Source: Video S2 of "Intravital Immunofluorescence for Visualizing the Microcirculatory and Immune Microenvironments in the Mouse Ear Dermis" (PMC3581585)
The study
The authors develop a way to image the living ear skin of anaesthetised mice with a stereomicroscope. The ventral skin and cartilage of the ear are surgically pulled away, exposing the dermis of the dorsal skin, which can then be labelled with antibodies to follow cells, vessels and matrix.

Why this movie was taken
It is part of the basic description of the surgical preparation, filmed after the ventral dermis and cartilage were removed. It is a single greyscale bright-field panel with no fluorescent marker described; contrast comes from the tissue itself. Mice were BALB/c unless otherwise noted (strain not stated for this movie). The time after surgery is not given. The clock at top right shows time of day, from 14:34:32 to 14:35:08 (about 36 s; the caption gives the duration as 1 min), over 185 frames, about 0.2 s apart on average. Scale bar 100 µm.

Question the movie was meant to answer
What is the state of the blood circulation in the dorsal ear dermis after this surgery?

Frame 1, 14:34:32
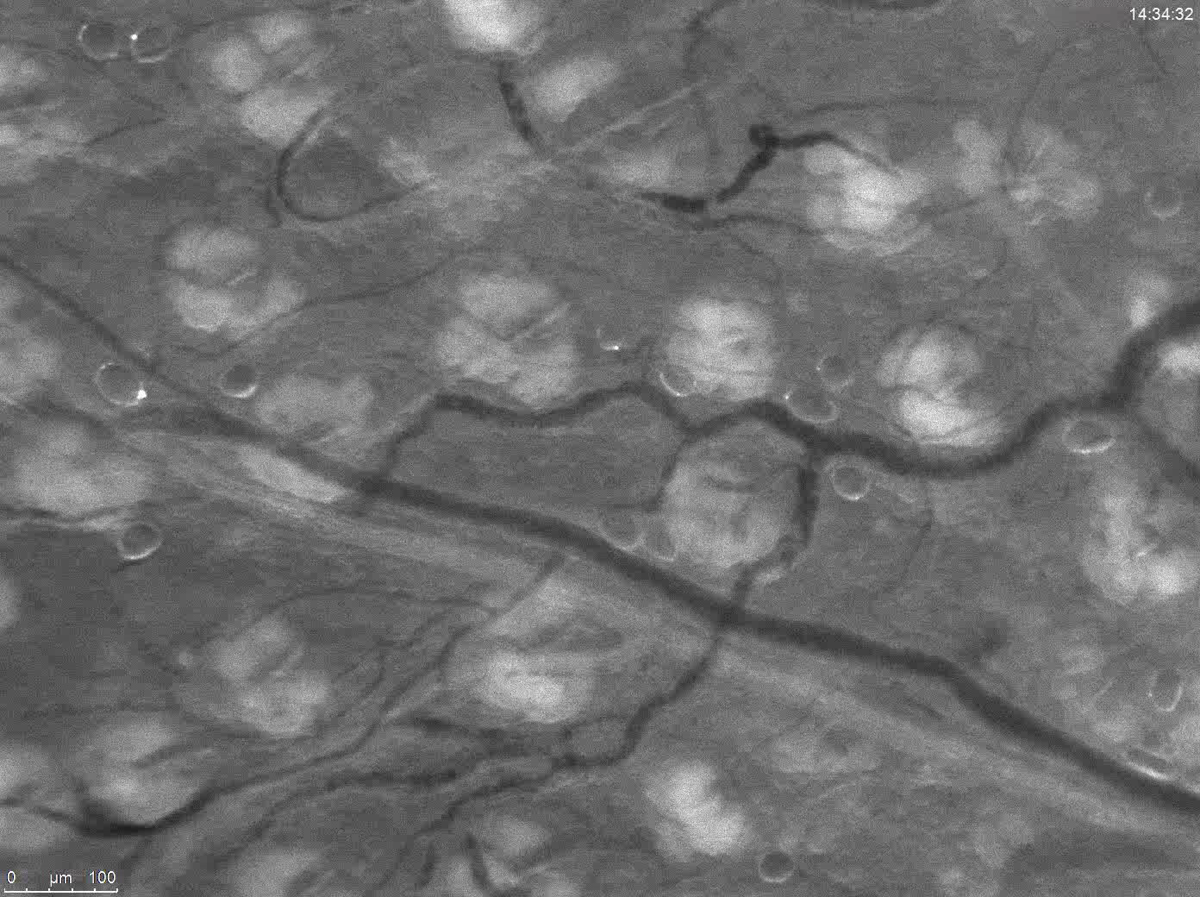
The dermal microcirculation of the ear is still filled with blood after the ventral skin and cartilage were removed. Haemoglobin absorbs light, so the red-cell columns make the vessels dark without any label. Normally arterioles feed capillaries around the hair follicles and within the dermis, and venules collect the blood; arteriolar tone and the pressure difference set the flow. Two trunks roughly 18-22 µm wide run through the tissue, joined or crossed by a side branch that loops around a follicle unit, and finer vessels converge below them. That calibre fits either arterioles or venules, so calibre alone cannot tell them apart. The pale fibrous band beside the straighter trunk is probably a nerve or collagen bundle, though a poorly filled vessel is possible. The bright lobed clusters are probably sebaceous glands, whose lipid scatters light, and the thin-rimmed, roughly 30-40 µm spheres are probably adipocytes or lipid droplets.

The movie asks whether surgery has left this network perfused. The main columns are continuous, with no obvious large haemorrhage. Near the upper edge, short, very dark, somewhat beaded segments, broken by a pale gap below a small knot, may hold packed, slow red cells, or may be vessels dipping out of focus. A filled vessel can still be stagnant, so moving red cells must decide.

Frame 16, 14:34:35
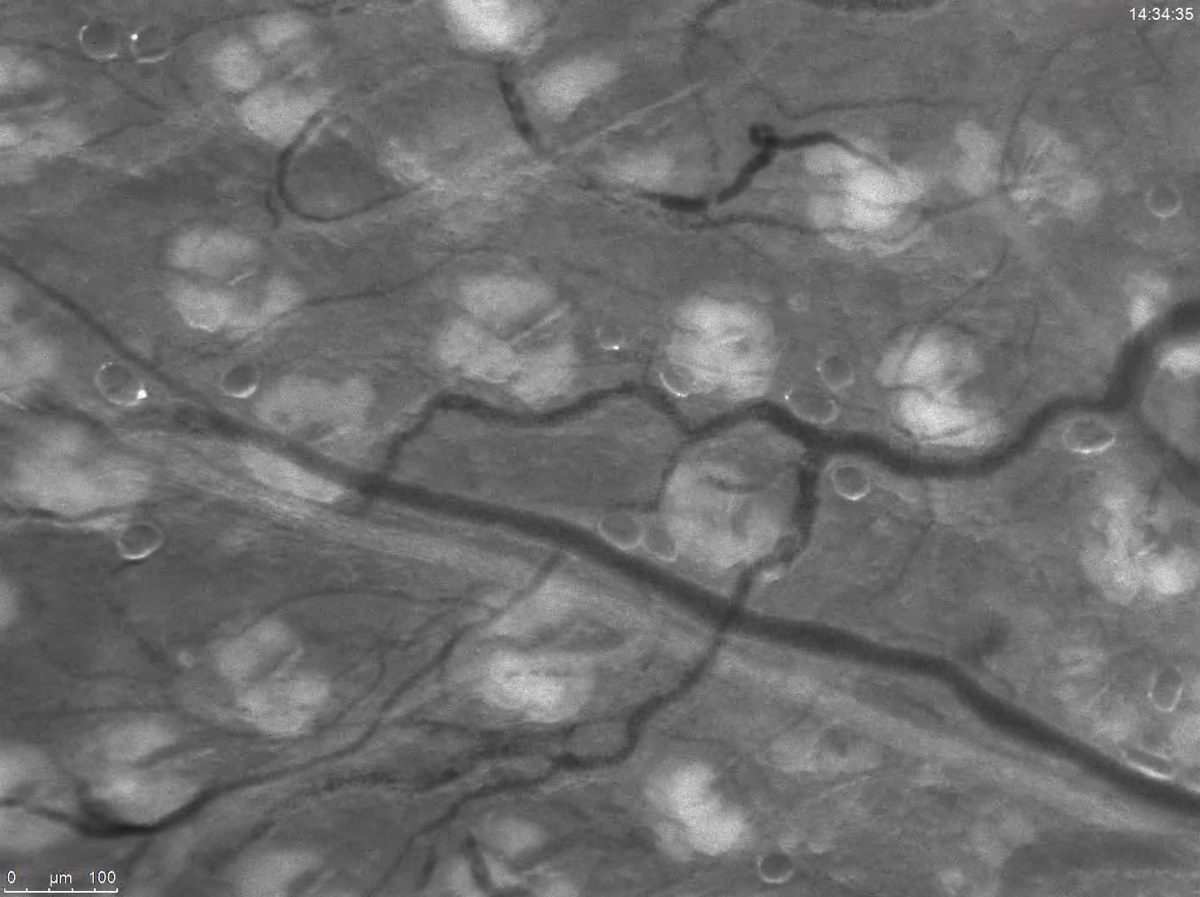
Red cells are moving through fine dermal vessels. In the capillary that curves under the follicle unit below the straight trunk, dark red-cell groups and pale plasma gaps advance along a fixed course, from the outer side of the unit toward the converging vessels, at roughly 10 µm/s. In one study of intact mouse ear, capillaries and venules carried blood at less than 100 µm/s [PMC6048163], so this path is slow but perfused. A capillary passes red cells nearly in single file, so unequal supply upstream breaks its column into groups and gaps. The image also becomes less noisy in these first seconds, so faint vessels that merely get clearer need not be newly recruited.

The two trunks stay evenly dark and equally wide, with no visible constriction over these 3 s. Their contents flicker from moment to moment more than the tissue beside them, as passing cells would make them do, but too fast to show direction. The very dark upper segments show no internal shift of their dark blocks and pale breaks, which fits local stasis.

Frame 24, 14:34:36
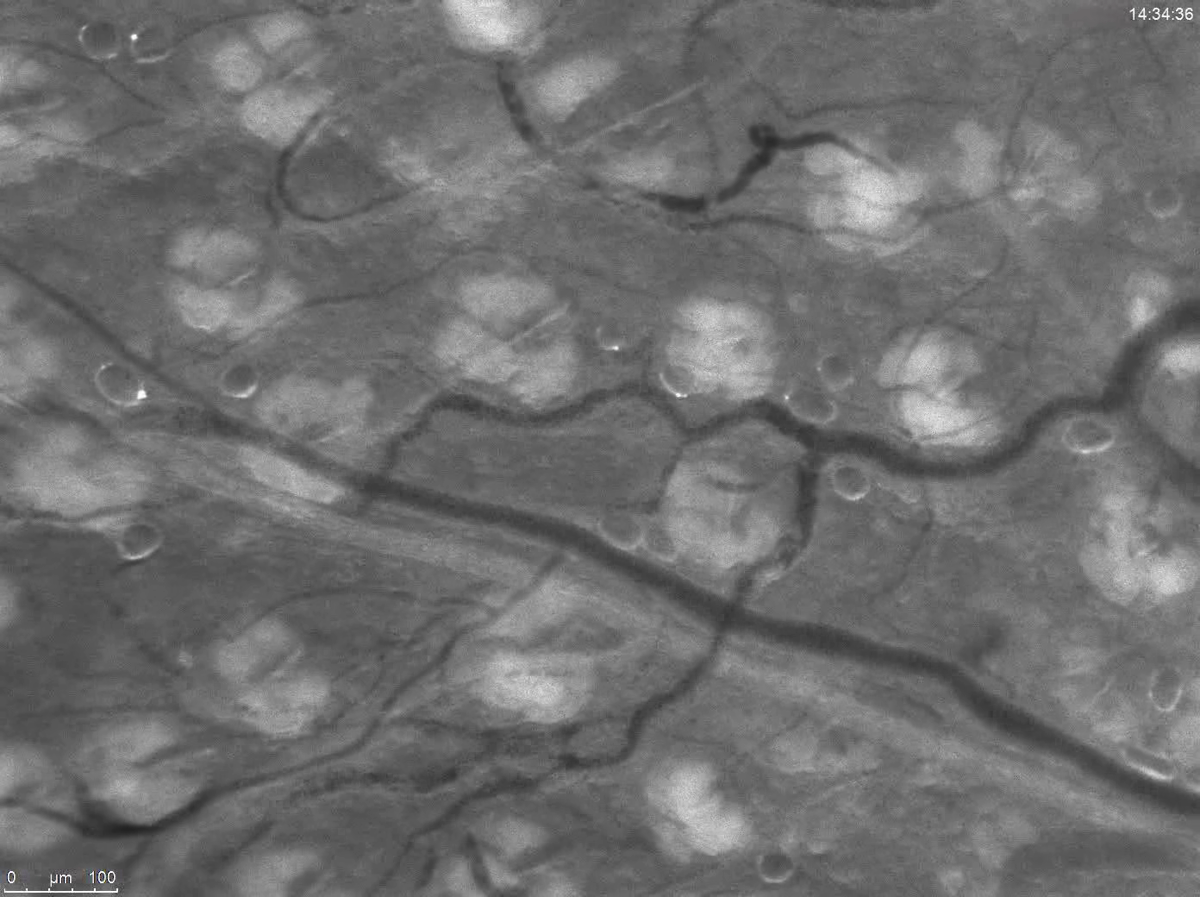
A stretch of plasma with few red cells enters a fine vessel and moves along it, so flow there is shown directly. The vessel skirts the follicle unit beside the narrow end of the straight trunk; its column pales first at the outer end, and over about a second the pale stretch advances some 25 µm toward the fibrous band, at roughly 20 µm/s. The vessel's course does not change, so its contents, not its wall, are moving. In the capillary curving under the neighbouring follicle unit, red-cell groups keep creeping at about half that speed. Both are within the range below 100 µm/s reported for capillaries and venules in intact mouse ear [PMC6048163].

Both trunks and their connecting branches hold their calibre, with no visible spasm or new leak. Their contents still change too quickly between images for any cell group to be followed, which would fit brisker flow. The very dark upper segments keep both outlines and internal breaks.

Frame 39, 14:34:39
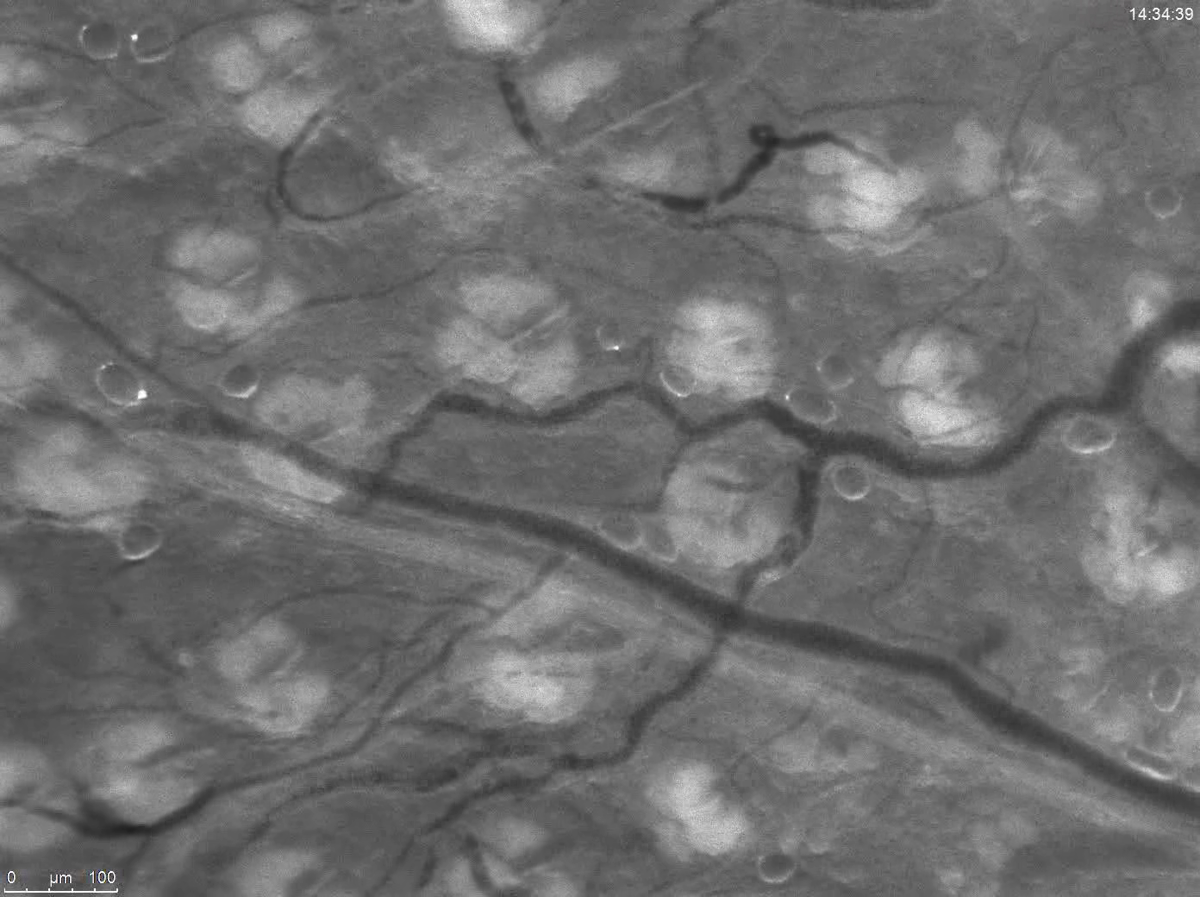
Plasma and red cells move on through separate fine paths. In the vessel skirting the follicle unit beside the narrow end of the straight trunk, the pale plasma stretch advances another 60-70 µm toward the fibrous band in these 3 s, about 20 µm/s. Beyond the straight trunk, the branch from the wavy trunk opens into a small loop and a cross-link to the converging vessels. The upper limb of that loop loses part of its dark column in the last two seconds, while the far part of the cross-link is still dark. The edge of the red-cell column travels away from the branch at roughly 35 µm/s, so plasma-rich blood is probably following red-cell-rich blood through the link. Unequal splitting of cells at the upstream fork could produce such a change without any vessel narrowing.

The trunks and their side loops keep their calibre and filling, so about 7 s have passed without visible spasm or leak. The very dark upper segments remain unchanged inside, in contrast with this traffic.

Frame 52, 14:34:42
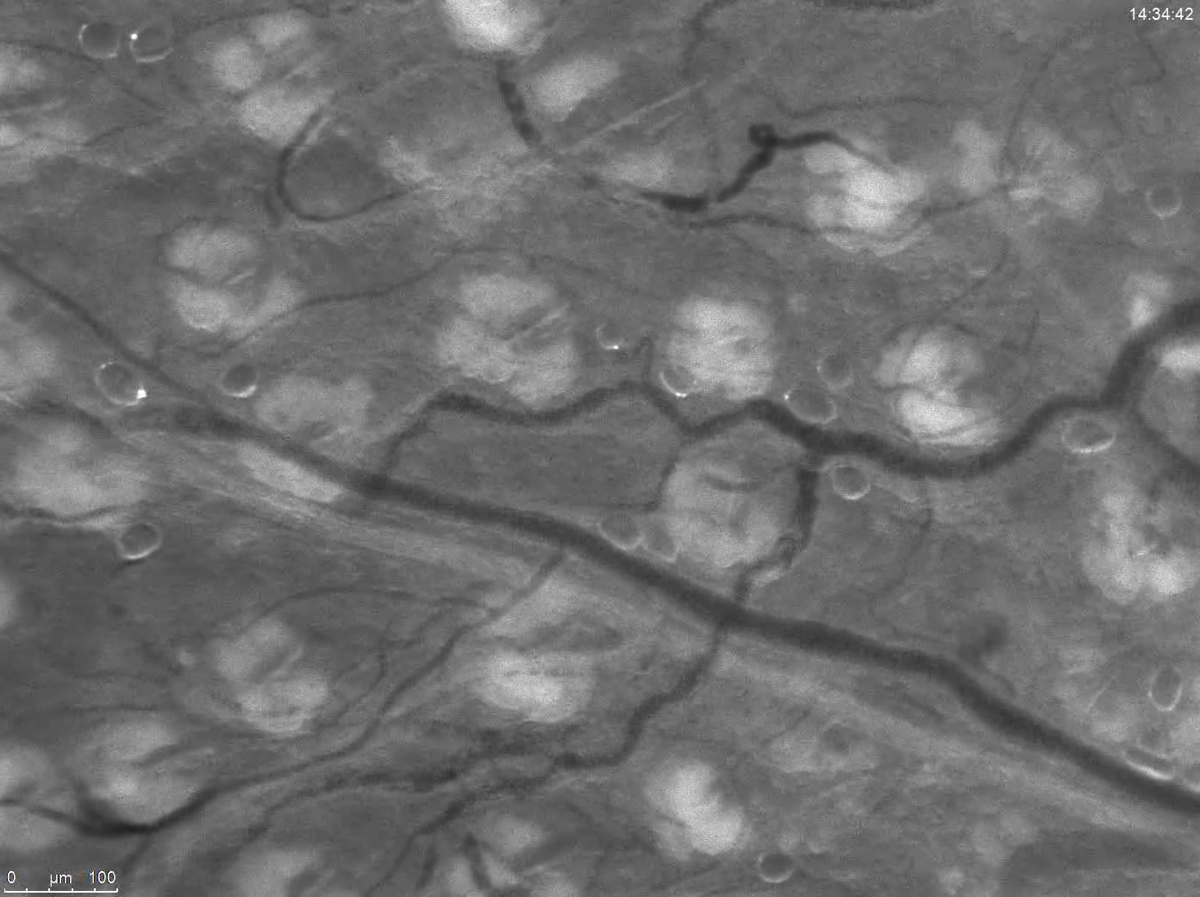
The red-cell column clears from the cross-link between the branch and the converging vessels. Its far part was still dark at the start of these 3 s and is pale by the end, after the edge of the column has travelled there from the branch side. The wall positions do not change, so plasma-rich blood has replaced red-cell-rich blood. Red cells divide unequally at diverging forks [PMC5114676], so a side path can lose most of its cells while its parent vessel stays filled, and the branch beside it is indeed still dark. In the vessel skirting the follicle unit at the narrow end of the straight trunk, the pale plasma stretch completes its passage: it has covered about 130 µm in six to seven seconds.

The trunks and the loops around the follicle unit show no narrowing or widening over about 10 s. This steady tone suits venules but cannot exclude quiet arterioles. The very dark upper segments keep the same internal breaks, which favours stationary packed red cells there.

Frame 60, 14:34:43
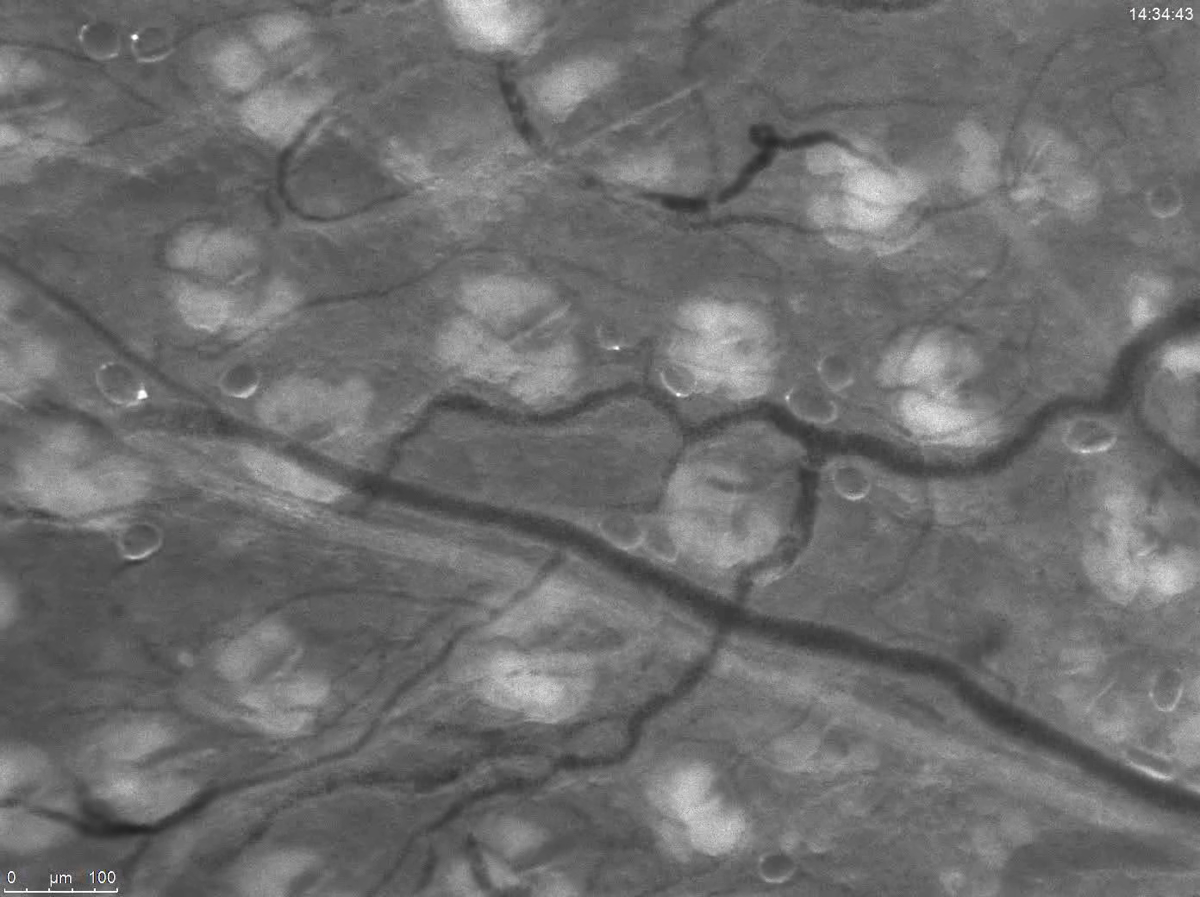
A new group of red cells enters the upper limb of the small loop beyond the straight trunk. This limb had gone pale, and during this second a dark group appears in its far half and darkens it, while the branch beside it stays filled. The supply to the cross-link therefore alternates between red-cell-rich and plasma-rich blood over seconds, as expected where cells split unevenly at a fork. In the capillary curving under the neighbouring follicle unit, red-cell groups keep creeping toward the converging vessels at about 7-10 µm/s.

The trunks and connecting loops keep their calibre, with no visible spasm or leak. The straight trunk is about 18-20 µm wide along most of its course, and a thin vessel of about 7-10 µm appears to meet it near its narrow end; it does not widen steadily past each branch, so its shape gives no hint of flow direction. The very dark upper segments keep the same breaks and bends, compatible with packed, stationary red cells.

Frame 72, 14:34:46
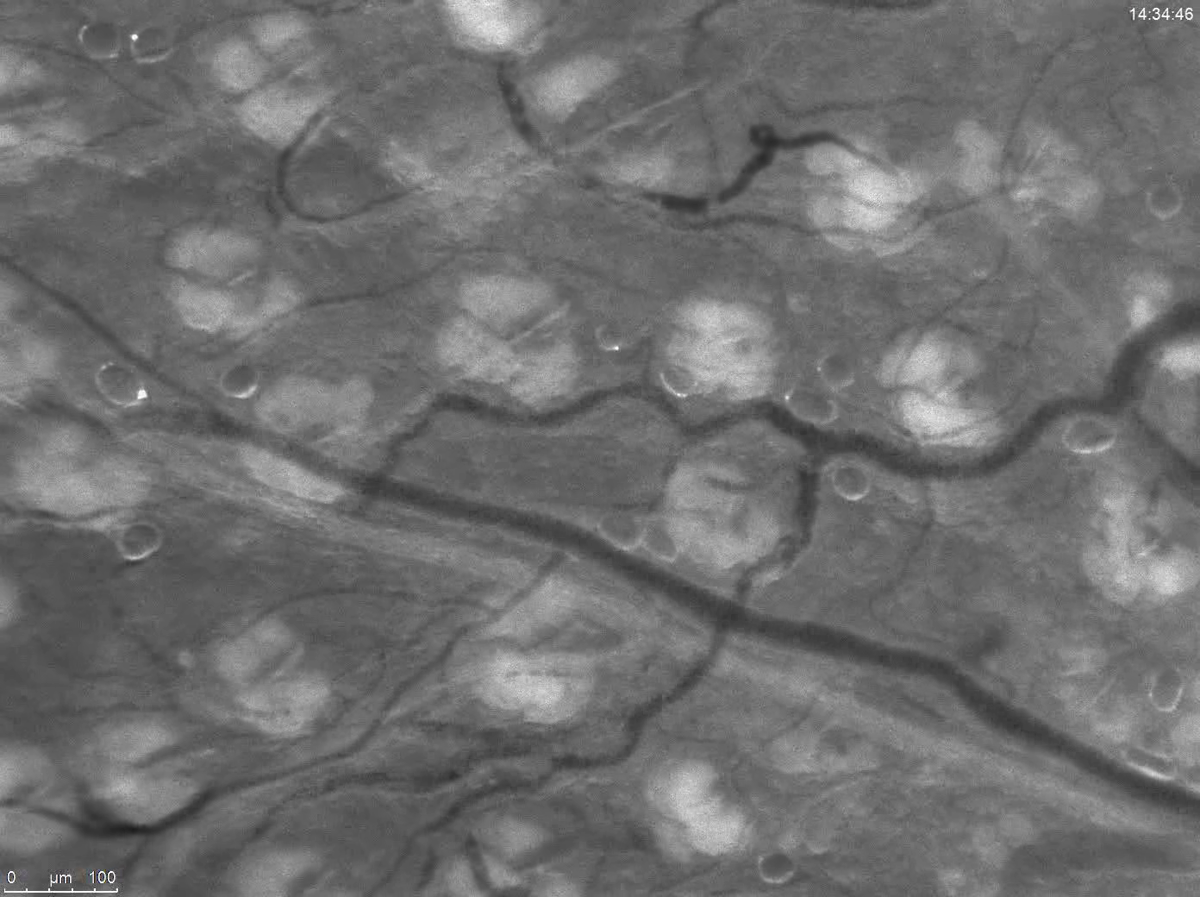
Red cells pass briskly through the capillary that crosses the follicle unit next to the small knot. A pale plasma gap runs the visible 55 µm of its length in about 0.6 s, away from the knot side, roughly 60-90 µm/s and several times faster than in the creeping capillaries elsewhere. So two capillaries in the same field differ widely in speed, and this one flows within about 100 µm of the very dark upper vessel, whose own blocks and breaks do not move.

The fresh red-cell group in the upper limb of the small loop beyond the straight trunk has moved out, leaving it pale again. The thin vessel down the side of the looped follicle unit, from the wavy trunk's side branch, also loses about a fifth of its contrast by the end while wider branches beside it stay dark; a plasma-rich stretch would do this without closing the wall.

The trunks and larger loops hold their width and filling, with no visible spasm or leak about 14 s into the movie.

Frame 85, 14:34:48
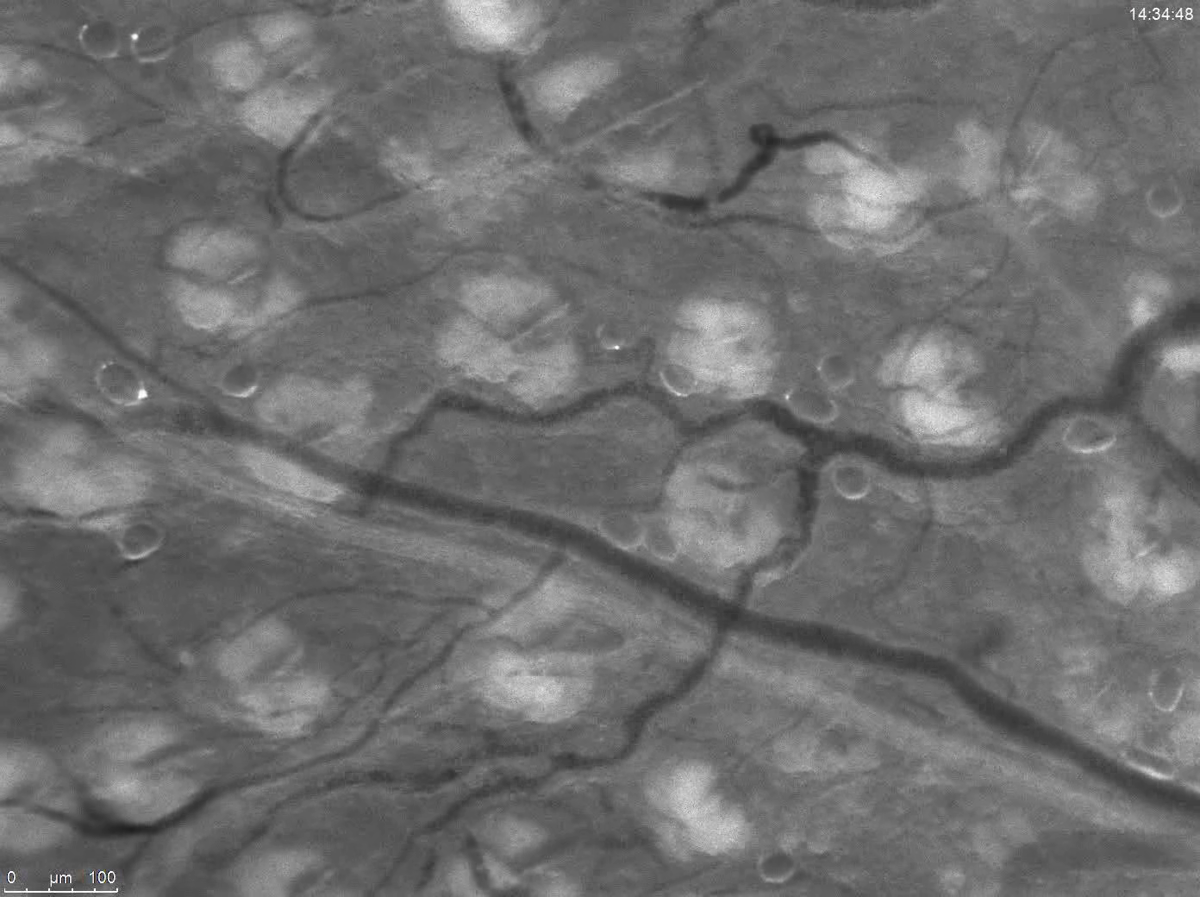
The side paths run low on red cells while the trunks stay filled. The cross-link between the branch and the converging vessels becomes paler along its length over these 2 s, so plasma-rich blood now fills it without any visible change in its course. The thin link beside the looped follicle unit regains its darkness, so its brief fading was a change of contents, not closure. The branch descending from the wavy trunk flickers along its whole length more than the tissue around it, which fits red cells streaming unevenly through it, though too fast to give a direction.

This branch may cross the straight trunk instead of joining it. It continues on the far side and the overlap looks darker, as expected when two blood columns absorb light in series, though a junction is not excluded. If they are separate, the two trunks could be an arteriole and a venule, a common pairing in skin. That is a guess until flow direction shows. The very dark upper vessel is unchanged.

